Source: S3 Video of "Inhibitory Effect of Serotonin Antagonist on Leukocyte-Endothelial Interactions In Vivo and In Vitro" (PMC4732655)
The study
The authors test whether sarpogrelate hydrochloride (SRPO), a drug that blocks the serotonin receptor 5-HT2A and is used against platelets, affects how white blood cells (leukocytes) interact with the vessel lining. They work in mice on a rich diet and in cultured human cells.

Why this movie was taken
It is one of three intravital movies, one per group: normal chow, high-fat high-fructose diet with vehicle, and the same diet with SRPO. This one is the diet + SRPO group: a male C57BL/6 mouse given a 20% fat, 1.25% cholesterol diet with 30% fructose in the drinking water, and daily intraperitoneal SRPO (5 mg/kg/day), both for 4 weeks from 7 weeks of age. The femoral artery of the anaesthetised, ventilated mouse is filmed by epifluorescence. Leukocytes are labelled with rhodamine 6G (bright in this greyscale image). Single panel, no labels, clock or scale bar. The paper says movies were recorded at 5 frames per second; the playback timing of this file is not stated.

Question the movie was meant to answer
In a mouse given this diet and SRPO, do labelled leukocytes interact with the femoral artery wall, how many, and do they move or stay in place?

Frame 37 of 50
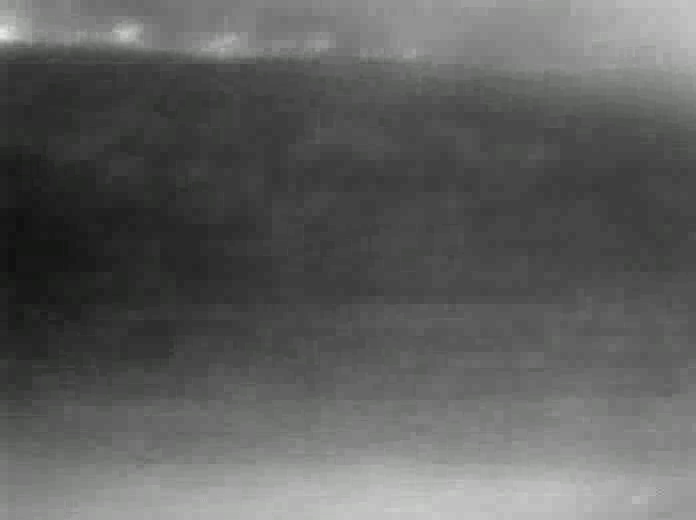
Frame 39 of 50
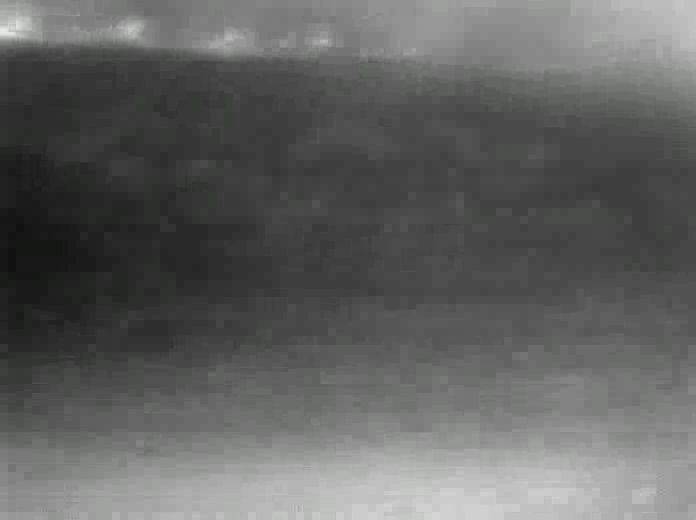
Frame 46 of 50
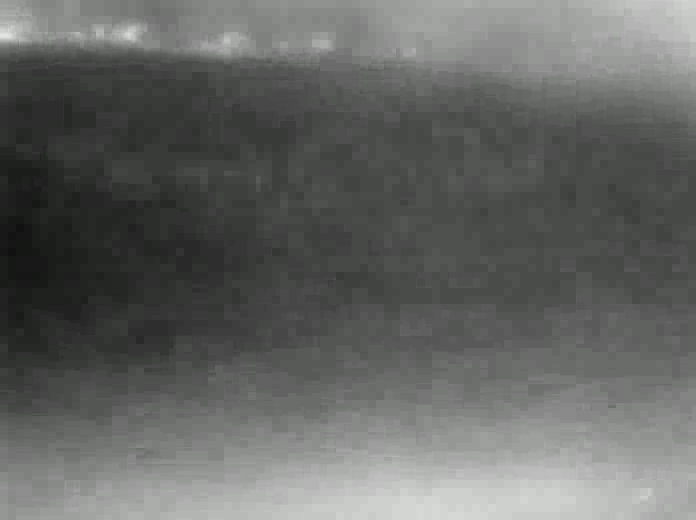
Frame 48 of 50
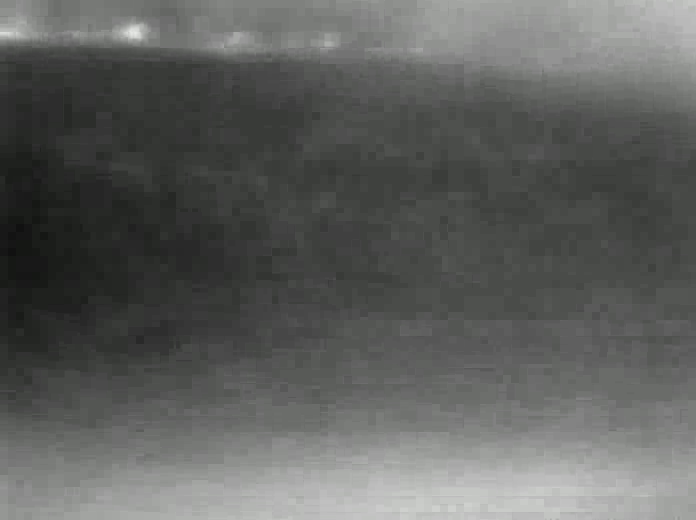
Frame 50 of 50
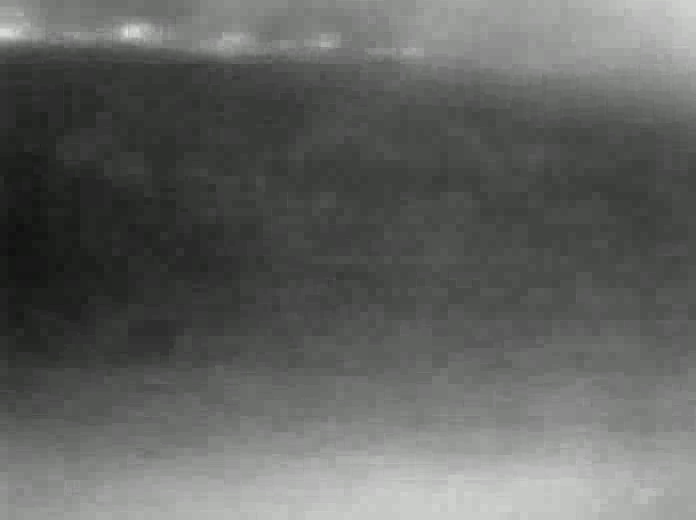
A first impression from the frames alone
One slow labelled cell moves steadily and passes fixed bodies without visible stopping or deflection. Seen: a compact rhodamine 6G-labelled cell enters at the field edge, advances about half its own width per frame in one direction, merges with the second bright body near frames 48-49, and an extension appears on its far side at frame 50. Known: crawling leukocytes are much slower and free arterial flow is much faster, and selectin rolling is often stop-and-go. Inference: rolling is the leading reading. The even pace and straight passage also suit a cell carried passively in a slow conduit beside the artery (small vein, vasa vasorum or collecting lymphatic). The choice matters because only a cell on the arterial endothelium answers the drug question.

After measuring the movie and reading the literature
One moving cell travels outside the artery's edge
In one movie from a drug-treated mouse, a single labelled cell moves along a strip just outside the artery's visible edge, where fainter material drifts the same way, so it may be in a neighbouring vessel and is weak evidence about the artery wall.

What could not be tested comes first: no vessel outline, depth series or flow tracer exists for the strip where this cell moves, so which vessel it is in, or whether it is in one, is inferred. The count is one cell, in one movie, over 13 frames.

The paper asks whether sarpogrelate reduces leukocyte contact with the femoral artery wall. A moving cell in the treated mouse bears on that only if it is on that wall. The cell itself is real: one continuous track, 11.2 px or about 0.6 cell width per frame, always rightward, with a track score at least four times any earlier window. Two parts of the first reading shrink. Its pace is not shown to be steady (step CV 0.49), and it crosses one fixed body, not several, emerging only as the movie ends.

Position argues against arterial rolling. In 13 of 13 frames the cell lies on the tissue side, whichever of four edge definitions is used. Fainter material drifts the same way, in the same lane, before it arrives: in the body-free stretch near the field edge the rightward bias is 2.2-2.45, and it disappears over the lumen. In the vehicle movie, 8 of 8 tracked rollers lie over the lumen and move left. In the normal-chow movie there is rightward tissue-side motion, though the paper plots zero rollers for that group.

Several measurements weaken this. The drift is not clear further along the strip. A whole-width test showed little bias at the cell's own distance (1.12). The normal-chow motion lies 45-60 px out, farther than this cell, and spills weakly across the edge. Vehicle-movie absence is weak: implanted cells were clearly recovered in only 1 of 4 windows. Speed and step variation match true arterial rollers, so a blurred arterial edge remains possible.

I therefore favour a small neighbouring vein or venule at about 0.55. The same lab exposes artery and vein together. Rolling and passive carriage cannot be separated; about 30 um/s, inferred from cell size, matches published venular rolling, while the lead over the fainter bands favours carriage. Arterial rolling, surface fluid (tissue is bathed) and lymph remain rivals.

The text read and all four figures do not mention this cell; Fig 2A's margins would leave it outside. The biology is ordinary. What remains is a caution for counting, with no evidence that any count was affected. A tracer, a focal series, or the raw recording would decide.

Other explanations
1. Rolling on the femoral artery endothelium, about 0.25. For: speed within that of 8 S2 tracks (8-28 px/frame) and CV within theirs (0.18-0.81), so motion alone cannot exclude it; epifluorescence edges are blurred by depth. Against: wrong side of the edge in 13 of 13 frames, and same-lane drift of other material. Untested: an axial section.
2. Cell or debris in surface fluid, about 0.12. For: the lab runs warmed buffer over the tissue; the faint bands are broad, defocused and not confined to a resolved tube. Against: the path parallels the edge for about 145 px and the drift vanishes over the lumen, where a surface film should continue.
3. Passive lymph carriage, about 0.06. Not excluded. Active lymphatic crawling (4.3-5.8 um/min) is about 300-fold too slow at the inferred scale.
4. Tissue drift, pulsation or compression ghost, about 0.02. Registered fixed bodies hold position while the object crosses 144 px; no control row shows such a line.

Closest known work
Nearest: PMC4759545 (opened, passages), same lab and preparation: artery and vein exposed, rhodamine 6G, 5 frames/s, arterial rolling and adhesion on high-fat diet. Same setup; in the passages read the neighbouring vein is not analysed. What is left as new: only this one tracked cell outside the margin, with same-lane drift.
PMC4732655 (opened): source; group counts only.
PMC3098847, PMC3591208 (opened, passages): same femoral method, x20 objective; no companion-vessel motion in the passages read.
PMC3102115 (opened, passages): wild-type venular rolling 33.1 um/s; similar to the inferred speed, in cremaster venules of known calibre and flow.
PMC5347029 (opened, passages): lymphatic crawling, far slower.
PMC8229118 (not opened): review on lymphatic leukocyte traffic in atherosclerosis.

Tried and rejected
Lag correlation of row profiles peaked near zero because static structure dominated, even in S1 where oblique lines are visible; replaced by a shear score, then edge-straightened and body-free. The whole-width version went partly against the same-lane claim (ratio 1.12 at 15 px); the body-free version supported it only at x 15-108.
Step regularity as a test of rolling: rejected, S2 tracks span CV 0.18-0.81.
Slowing (quadratic residual 208 versus 266): not convincing in 13 points.
'None in S2 margin' as a firm control: withdrawn. Implants were missed or weak after about frame 10 because S2 darkens and is compressed. S2's margin is blurred, and a full-range edge search gave a spurious y=175.
S1 absence of motion in the lumen is firm only more than about 40 px inside the edge; nearer, a weak rightward bias (1.1-1.2) spills across.

